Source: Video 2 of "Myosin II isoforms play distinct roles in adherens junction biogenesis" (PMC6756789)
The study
The authors place pairs of single MDCK (dog kidney epithelial) cells on fibronectin-coated micropatterns 5 µm apart, surrounded by a surface that repels cells. Adding a BCN-RGD peptide makes that surface adhesive, so the cells are released and can spread, move and meet. They use this to study how actomyosin contractility and non-muscle myosin II contribute to new adherens junctions.

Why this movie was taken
It is the drug-treated counterpart of a film of untreated cells. The cells are treated with 50 µM Y27632 (Y27), a ROCK inhibitor used to reduce myosin II-driven contractility; in this protocol it is added together with the peptide. Green is GFP-E-cadherin, the adhesion protein of adherens junctions; blue is Hoechst (nuclei). Single panel, spinning disk confocal. The printed clock runs from 00:00 to 06:30, apparently hours:minutes, with about 10 min between distinct frames; clock zero may be about 3 h after peptide and drug addition, but this is not certain. Scale bar 10 µm.

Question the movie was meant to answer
How do cells treated with the ROCK inhibitor behave, and what happens to any contacts between them over time?

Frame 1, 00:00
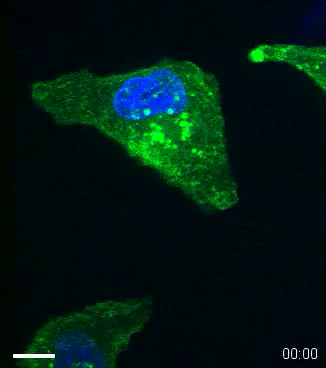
These MDCK cells have been freed from their micropatterns and now crawl as separate individuals, with no cell-cell contact in view. The whole cell has pulled out into three broad lobes with inward-curving edges between them. A second cell enters from below, and a third reaches in with a narrow process that stops roughly 10 µm short of the first.

E-cadherin normally binds its counterpart on a neighbour, gathers at the contact and couples through catenins to actin. ROCK promotes myosin II activity by raising light-chain phosphorylation, so Y27632 should weaken the contractility that tenses this actin and retracts cell rears. The experiment asks whether cells with low contractility can still meet, build a junction and keep it.

With no partner, GFP-E-cadherin is spread over the cell in a fine speckle, with no junctional band along any edge. The bright clusters beside the nucleus are probably Golgi or endosomal pools, cadherin in transit that could supply a future contact. The tapering arms fit weak retraction under ROCK inhibition, though migrating untreated cells can also elongate. The bright knob on the third cell's tip may be a poorly retracted tail or a leftover of an earlier contact; one frame cannot decide.

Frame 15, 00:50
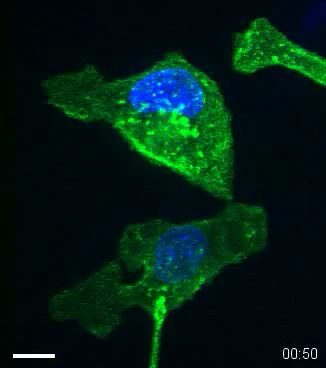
The two MDCK cells have met, built a cadherin contact and all but lost it within about 30 minutes. Each pushed a lobe toward the other, and by 00:20 GFP-E-cadherin had gathered into a sharp line about 10 µm long, nearly four times brighter than the membrane beside it, so reduced ROCK activity does not prevent cadherin from engaging and accumulating. By 00:30 the line had become ragged. The upper cell's arm then narrowed and shortened, leaving a bright patch about 7 µm wide at 00:40 and now at most a point of touch without enrichment.

The cells are not crawling apart: the lower cell's nucleus moves about 17 µm toward its partner between 00:30 and 00:50, and the two nuclei close from about 49 to 37 µm. The contact shrinks because the upper cell's arm withdraws from it, probably with cadherin clusters too weakly anchored to tensed actin to hold the arm in place. In the untreated pair of the same study, an equally small first patch stays and widens.

The bright band on the upper cell's free edge cannot be junctional; it may be folded or thicker membrane, and untreated cells carry such bands too.

The lower cell trails a long, thin tail, fitting poor rear retraction, yet the upper cell's arms still shorten, so retraction is not abolished. The third cell's knob spread into a broad lobe, making a stuck tail remnant unlikely.

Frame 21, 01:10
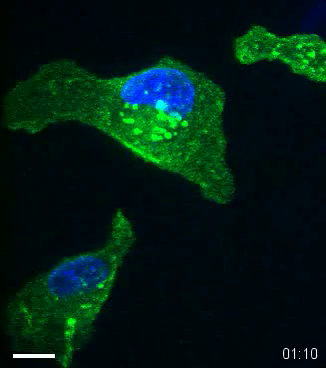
The pair has separated completely: by 01:00 a gap of about 10 µm divides the cells, with no cadherin patch left on either former contact edge. The lower cell has reversed: its contacting lobe thins to an arm as its opposite lobe broadens, then its nucleus follows, moving about 9 and then 16 µm in successive 10-minute steps. Migration is therefore vigorous despite ROCK inhibition, probably driven by Rac/Arp2/3-based protrusion. The contact had already shrunk to a point before this nucleus turned back, so the pull can at most have broken the last touch. By 01:10 that arm is gone or has swung round to the new upward-pointing one; the interval is too long to tell.

The upper cell extends its side lobe about 10 µm, roughly at right angles to its partner. This lobe was there before the cells met, so it need not be a response to contact. The cell keeps an arm near the old contact site, its tip re-spreading.

E-cadherin beside its nucleus has resolved into larger, rounder bodies, probably endosomes. Internalised junctional cadherin could contribute, but the third cell, which has touched nobody in view, shows similar bright spots, so contact loss need not be the cause.

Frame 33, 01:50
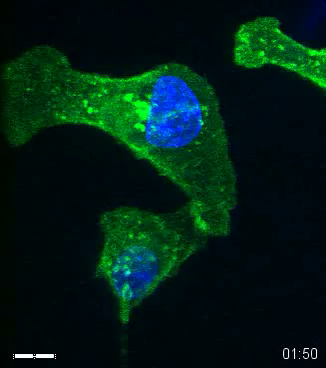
The lower MDCK cell has reversed its polarity and remade contact with the upper cell, so the first separation was not a lasting loss of adhesive ability. Its nucleus first drifts about 10 µm away, but its narrow arm re-spreads from 01:20 into a thin, broad lobe. The upper cell's arm also lengthens by several micrometres, and the two almost touch at 01:40. By 01:50 they have met, with GFP-E-cadherin concentrated in a short, irregular patch. Overlapping membranes could add signal, but this compact spot suggests that cadherin is clustering again with ROCK inhibited.

The lower cell's nucleus then jumps nearly 20 µm toward the contact as its opposite side collapses into a tail trailing a faint fibre. Retraction is therefore substantial, though incomplete, perhaps using residual myosin activity.

The upper cell's bright cadherin bodies gather on the side of its nucleus away from the contact, beginning before the touch, so contact did not trigger this. It stays stretched between opposing lobes, a pull that may test the new junction.

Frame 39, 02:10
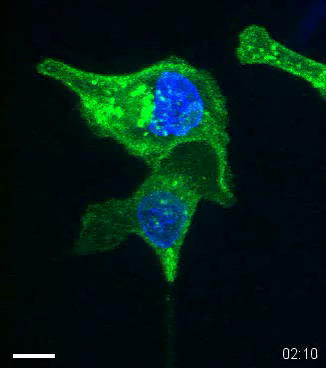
The lower MDCK cell is driving into the upper one and turning a small adhesive patch into a long shared border. Its nucleus advances about 15 µm over the interval, while its thin leading lobe presses a concave arch into the upper cell's underside. Contact now runs roughly 25–30 µm, so ROCK inhibition does not block junction expansion; protrusion probably supplies the force.

GFP-E-cadherin follows the whole border at much the same peak brightness, standing out as a line beside the upper cell's descending arm because the neighbouring lamella is dim, and less around the arch, where the upper cell's body behind it is bright. That peak is no higher than in the first patch at 01:50 and only slightly above the upper cell's free edge. Cadherin is therefore spreading along a longer border rather than becoming denser, and membrane overlap or folding could contribute, so contact length need not mean a mature junction.

The upper cell's far lobe collapses into a narrow arm and withdraws at least 8 µm, mostly after 02:00, although its nucleus hardly moves. This probably removes an opposing pull on the contact. The lower cell, however, opens a new free lobe to the side, which may later draw it away. Its trailing fibre swings sideways with the cell body, suggesting a tether held mainly at its distant end.

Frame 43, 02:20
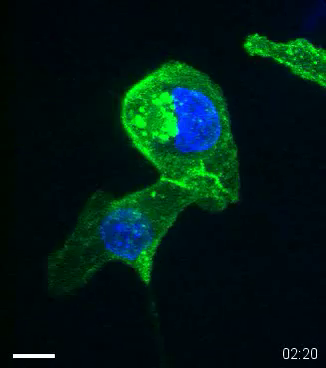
The upper MDCK cell has let go of its far side and gathered up against its neighbour, while the lower cell now pulls the other way. The upper cell's arm withdraws roughly 20 µm in 10 minutes and its nucleus shifts about 6 µm toward the contact. With ROCK inhibited, this is probably elastic recoil after the tip detached, perhaps helped by residual myosin. The bright cadherin along its newly rounded free edge cannot be junctional and probably reflects piled-up membrane.

The contact has shortened to nearly 20 µm. GFP-E-cadherin now forms sharper lines along it, about 1.5 times brighter than before, but the upper cell's free edge brightens by as much. The brighter border may therefore come largely from the cell gathering its surface rather than from cadherin recruited to the junction. The branched, kinked path suggests overlapping or folded membranes and a slack interface rather than one tensed, straight junction.

The lower cell's side lobe has become its leading edge, as anticipated, advancing about 10 µm; its nucleus follows by 9 µm, leaving a broad bridge to the contact. The contact withstands this pull so far.

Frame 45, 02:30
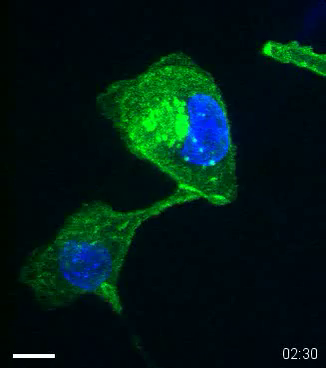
The junction is now holding as the lower MDCK cell migrates away, but it has become the last anchor of a stretched cell. That cell's nucleus moves another 12 µm or so from the contact, and its broad bridge collapses into an arm only about 3 µm wide. The contact shortens to roughly 12–13 µm, losing its branches and kinks to leave a nearly straight GFP-E-cadherin line that is somewhat dimmer than at 02:20.

Straightening fits slack or overlapping membrane being peeled away and the rest pulled taut, so the contact probably carries load despite ROCK inhibition, though matrix adhesion at the arm's tip could share it. A narrowing arm also preceded the first separation. This contact is nearly twice as long as the patch left then, but its cadherin is no denser along its length, so it has no clear advantage beyond size. The short streak left inside the upper cell may be remnant border or internalised cadherin.

The upper cell re-spreads, extending a thin lobe about 6 µm on its side away from the contact. Its bright free-edge band largely disappears, supporting piled-up membrane rather than a junction.

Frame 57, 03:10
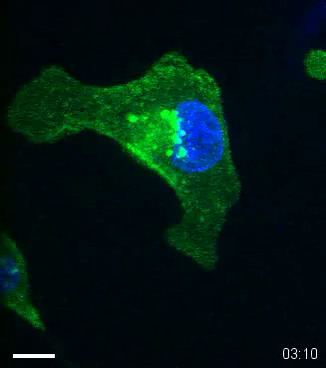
The junction has failed, and the two MDCK cells have parted a second time. By 02:40 the bright GFP-E-cadherin line had peeled down to a small point at the arm's tip. By 02:50 the arm had let go and shortened by about 16 µm, as expected if it had been pulled taut. This contact lasted about 50 minutes, against about 30 for the first, so the holding I noted at 02:30 was brief. In other epithelia, tension on α-catenin recruits vinculin and reinforces cadherin–actin links; with ROCK inhibited, that reinforcement may be too weak for a migrating partner.

The lower cell keeps crawling away and is leaving view, its nucleus moving roughly 6 µm per 10 minutes. Cadherin streaks near the arm's base give way to a cluster beside its nucleus by 02:50, possibly internalised junctional protein or regrouped Golgi and endosomes.

The upper cell extends about 20 µm on its free side and 16 µm through the former contact site, which lacks a cadherin band. Its nucleus barely moves, so these opposing lobes stretch the cell without displacing it.

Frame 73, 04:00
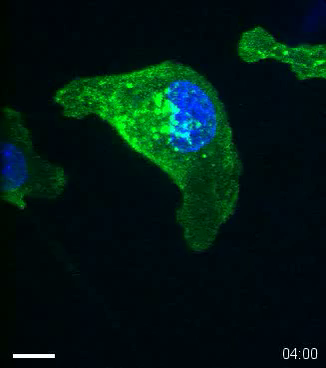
The upper MDCK cell has lost both opposing lobes and is polarising again. Its arm through the former contact site shortens by about 15 µm between 03:30 and 03:40. The far arm narrows to about 2–3 µm, then by 03:50 has sprung back at least 14 µm, leaving a retraction fibre. The nucleus shifts only about 5 µm, consistent with balanced pulls. Tips probably detach once stretched, with recoil or residual myosin shortening the arms under ROCK inhibition. GFP-E-cadherin speckle brightens over the gathered body without a partner, suggesting folded or thicker membrane. By 04:00 a thin lobe has regrown about 12 µm toward the old contact site.

The lower cell, probably the same one given its trailing fibre, has turned back. It comes within about 9–10 µm of the upper cell's far arm at 03:40, but that arm's recoil reopens the gap; by 04:00 new protrusions from both cells have closed it to about 8 µm. The third cell advances roughly 16 µm, to about 9 µm away. No visible pair is touching, but continued protrusion makes another encounter likely.

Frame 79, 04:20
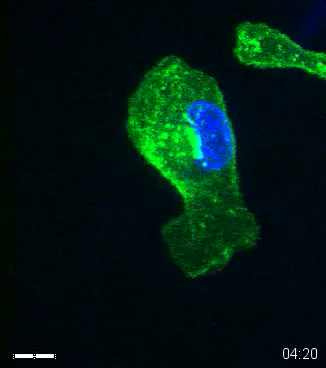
The upper MDCK cell resolves its competing fronts into one. Its side arm, facing the lower cell, tapers by 04:10 and has been absorbed by 04:20, pulling back about 18 µm, while its thin lobe fans from roughly 14 to 24 µm wide and advances 6-7 µm. The nucleus follows by about 6 µm. With ROCK inhibited, protrusion probably sets direction, and the losing arm again goes through recoil or residual contractility.

The lobe carries little GFP-E-cadherin, as expected of thin lamella, and the streaks near its free margin are probably ruffles, since nothing touches it. Perinuclear cadherin, scattered at 04:00, gathers again into a compact bar lying in a nuclear indentation, probably Golgi or recycling endosomes. A similar bar lay against the nucleus at 03:40, so this is not a one-way condensation. It lies beside the nucleus rather than toward the new front.

The encounter I thought likely at 04:00 has not occurred: the lower cell pulls back and leaves view, while the third cell broadens its tip and the gap to it narrows to about 6–7 µm without a touch.

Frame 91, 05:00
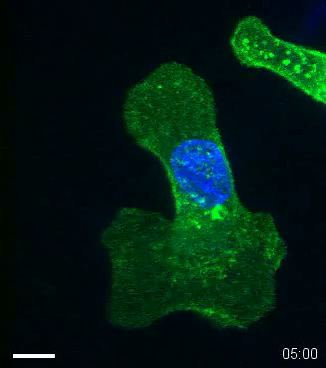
The upper MDCK cell has committed to its new front and is moving its interior to match. The leading lobe fans from about 23 to 44 µm wide and advances roughly 12 µm, with the nucleus following by about 9-10 µm. The perinuclear cadherin bar, previously beside the nucleus, swings to its front end by 04:30 and lies ahead of it by 04:40. Assuming it marks Golgi or recycling endosomes, organelle reorientation followed the choice of front, and may then supply membrane to it.

The rear barely retracts and flattens into a thin lobe, even putting out a brief sideways ruffle at 04:40. The cell therefore lengthens by about 10 µm, fitting weak rear contraction under ROCK inhibition; my "one front" was too simple. GFP-E-cadherin dims as the body spreads, supporting thicker or folded membrane earlier. The cadherin-rich concave front edge faces no neighbour, so it is not a junction.

The third cell's arm thickens, but the upper cell's near side draws back, widening the gap from 6–7 to about 9 µm, so no contact forms.

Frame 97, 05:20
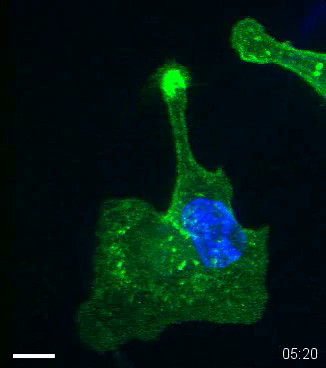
The upper MDCK cell is shifting its body into the front while its rear collapses into a tail. The rear lobe shrinks from about 22 µm to a 17 µm cap on a narrowing neck by 05:10, then to a 4 µm arm by 05:20. Its tip hardly moves, so it probably remains anchored to matrix; rear release, as much as shrinkage, seems to be limiting under ROCK inhibition. The nucleus moves roughly 6 then 9 µm forward and elongates as it enters the broad lobe.

The tip condenses into a bright GFP-E-cadherin knob without touching a neighbour, probably gathered, thicker membrane. A similar knob on the third cell at 00:00 therefore need not have come from a past contact.

One front corner advances about 5 µm while the other stalls, so the cell may be turning. The front's bright edge band fades, supporting a ruffle. The perinuclear bar breaks into scattered spots by 05:10, and the nucleus then draws level with them, so organelles no longer clearly lead it.

The third cell's gap widens to about 12 µm, mainly because the rear lobe narrows.

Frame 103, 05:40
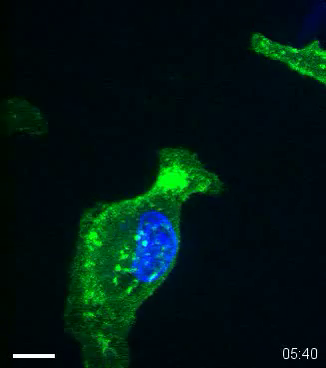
The upper MDCK cell has turned and finally freed its rear, still without touching a neighbour. The stalled front corner collapses by about 17 µm by 05:30, while the other side persists and extends out of view, supporting the turn suspected at 05:20. The nucleus shifts sideways about 9 then 5 µm, away from the lost corner.

The tail tip slips only about 3 µm at first, then springs back roughly 20 µm between 05:30 and 05:40. Slow then abrupt movement supports adhesion release as the limiting step under ROCK inhibition, with elastic recoil or residual myosin doing the shortening. The GFP-E-cadherin knob travels with the tip and stays compact, as gathered membrane would. A thin lobe spreads around it, joining a side protrusion present since 05:30, so the rear can protrude again almost at once.

The third cell's arm thins and withdraws about 4-5 µm. A faint lobe, possibly the returning lower cell, enters from the side but remains about 22 µm away.

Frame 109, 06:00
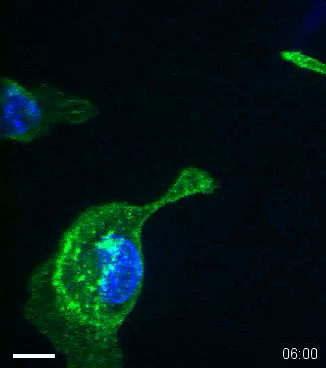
The upper MDCK cell re-anchors its freed rear and is already stretching it into a new tail as it crawls away. The cadherin-rich knob disappears by 05:50, leaving a fan on a narrow neck. The fan's outer edge barely moves while the nucleus travels about 4 then 6 µm, and the neck draws out to 2-3 µm wide. The knob's dispersal without a partner supports gathered membrane. Repeated anchoring and stretching fits rear release limiting retraction under ROCK inhibition.

A thin lobe spreads about 10 µm sideways, so protrusion is steering the cell again. The GFP-E-cadherin band behind it follows the boundary between thick body and thin lamella, so it is not a junction. A perinuclear cadherin cluster, probably Golgi or recycling endosomes, appears by 05:50 on the tailward side of the nucleus, so organelles need not precede the front.

The third cell's arm thins, then withdraws about 8 µm. The entering cell, its nucleus now visible, extends roughly 10 µm after 05:50, yet the gap stays near 22 µm because the upper cell is leaving.

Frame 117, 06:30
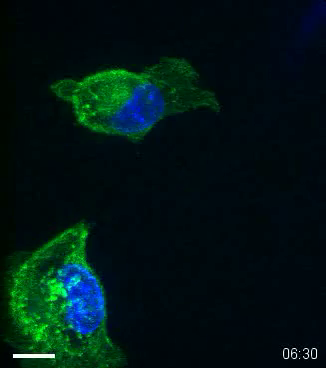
The MDCK cells end the film as fast-moving single cells. The upper cell completes a second cycle of tail stretching and release: its anchored fan collapses into a thin strand, the tip slips about 4 µm by 06:20, then springs back nearly 30 µm by 06:30. Its nucleus meanwhile advances only 3-5 µm per 10 minutes. This repeated slip and snap supports adhesion release limiting rear retraction under ROCK inhibition, with elastic recoil or residual myosin shortening the tail.

The entering cell fans out a thin, cadherin-poor lamella and its nucleus travels about 6, 7, then 16 µm, leaving a short tail behind. Its path runs past the departing cell rather than into it: the gap narrows to about 15 µm at 06:20, beside the stretched tail, and returns to 20 µm once the tail snaps. The third cell's arm withdraws at least 10 µm out of view by 06:10.

Without partners, GFP-E-cadherin remains perinuclear and speckled. Both visible contacts accumulated cadherin yet lasted only about 30 minutes and 50–70 minutes, and none has re-formed since 02:50. The untreated pair of the same study keeps and widens its contact for over 4 hours with nearly stationary nuclei, so the loss here fits the treatment, though weak reinforcement, strong migration and missed encounters could all contribute.

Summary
MDCK cells released from patterns crawl, meet, gather E-cadherin where they touch, and must then hold that contact against their own movement. With ROCK inhibited, two cells met twice. The first contact had a sharp GFP-E-cadherin line by 00:20, was ragged by 00:30 and was gone by 01:00; it failed as the upper cell's arm withdrew, while the lower cell was still advancing. The second began by 01:50 and spread to about 25–30 µm by 02:10 as the lower cell pushed in. It sharpened by 02:20, shrank to a straight line by 02:30 as that cell crawled away, peeled to a point by 02:40, and was lost by 02:50.

No visible contact formed afterward. The remaining cells extended competing lobes, turned, and stretched rears into thin tails that snapped back by 05:40 and 06:30. Cadherin without a partner stayed speckled, perinuclear, or in ruffles and bunched membrane. Probably Rac/Arp2/3-type protrusion supplied the drive, while weak contractility left both rear release and junction reinforcement poor. The movie shows movement and cadherin, not myosin activity or force.

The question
The treated cells migrate vigorously, are often elongated and change direction often: nuclei typically move about 4 µm per 10 minutes, with jumps up to 18 µm. They still form contacts, enrich cadherin and expand a junction, but neither visible contact lasted: about 30 minutes for the first, 50–70 for the second. The contact at 02:10, its straightened line at 02:30, and the separated cells at 02:50–03:10 show this best; 03:10–06:30 shows continued solitary crawling.

The untreated pair (Video 1) differs on every count. Its cells stay compact, their nuclei move under 1 µm per 10 minutes on average, and one small patch formed at 00:50 persists to the end at 05:00, widening to about 45 µm. Myosin IIA-depleted cells (Video 3) also stretch, trail thin tails, and meet and part, which fits reduced contractility as the cause.

The movie answers the descriptive question clearly for this one pair, but the cause only partly. One treated and one untreated pair cannot give a rate, and nothing here confirms that myosin activity fell. Whether contacts fail because they are weak or because the cells move so much is also open, and cells leaving view limit the later record.

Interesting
1. Tails stay anchored, slip a few micrometres, then spring back 20–30 µm (05:20–05:40, 06:00–06:30). Matrix release, rather than shortening, may limit rear retraction; the same inhibitor lengthens the trailing ends of crawling monocytes (PMC4848558). The pattern is clear, the mechanism moderately likely. Image paxillin and myosin light chain, vary RGD density, and add blebbistatin to test for residual myosin.

2. The second junction grew long without becoming denser in cadherin (01:50–02:10), then brightened as it shortened (02:20) and straightened while dimming slightly (02:30), just before failing. The upper cell's free edge brightened as much at 02:20, so gathered membrane could explain that rise, and no loading of the bonds is needed. The pattern is fairly clear, its cause not. Measure total junctional cadherin beside a membrane marker, with vinculin and an E-cadherin tension sensor.

3. The lower cell reversed after each contact, moving away within 10–20 minutes (00:50–01:10, 02:10–02:30), suggesting contact inhibition of locomotion. Confidence is low: it soon returned after the first parting, and the upper cell's side lobe existed before they met. Frequent reversals without contact (03:40–04:20) could look the same. Track protrusion direction and Rac activity across many encounters, with and without drug or E-cadherin.

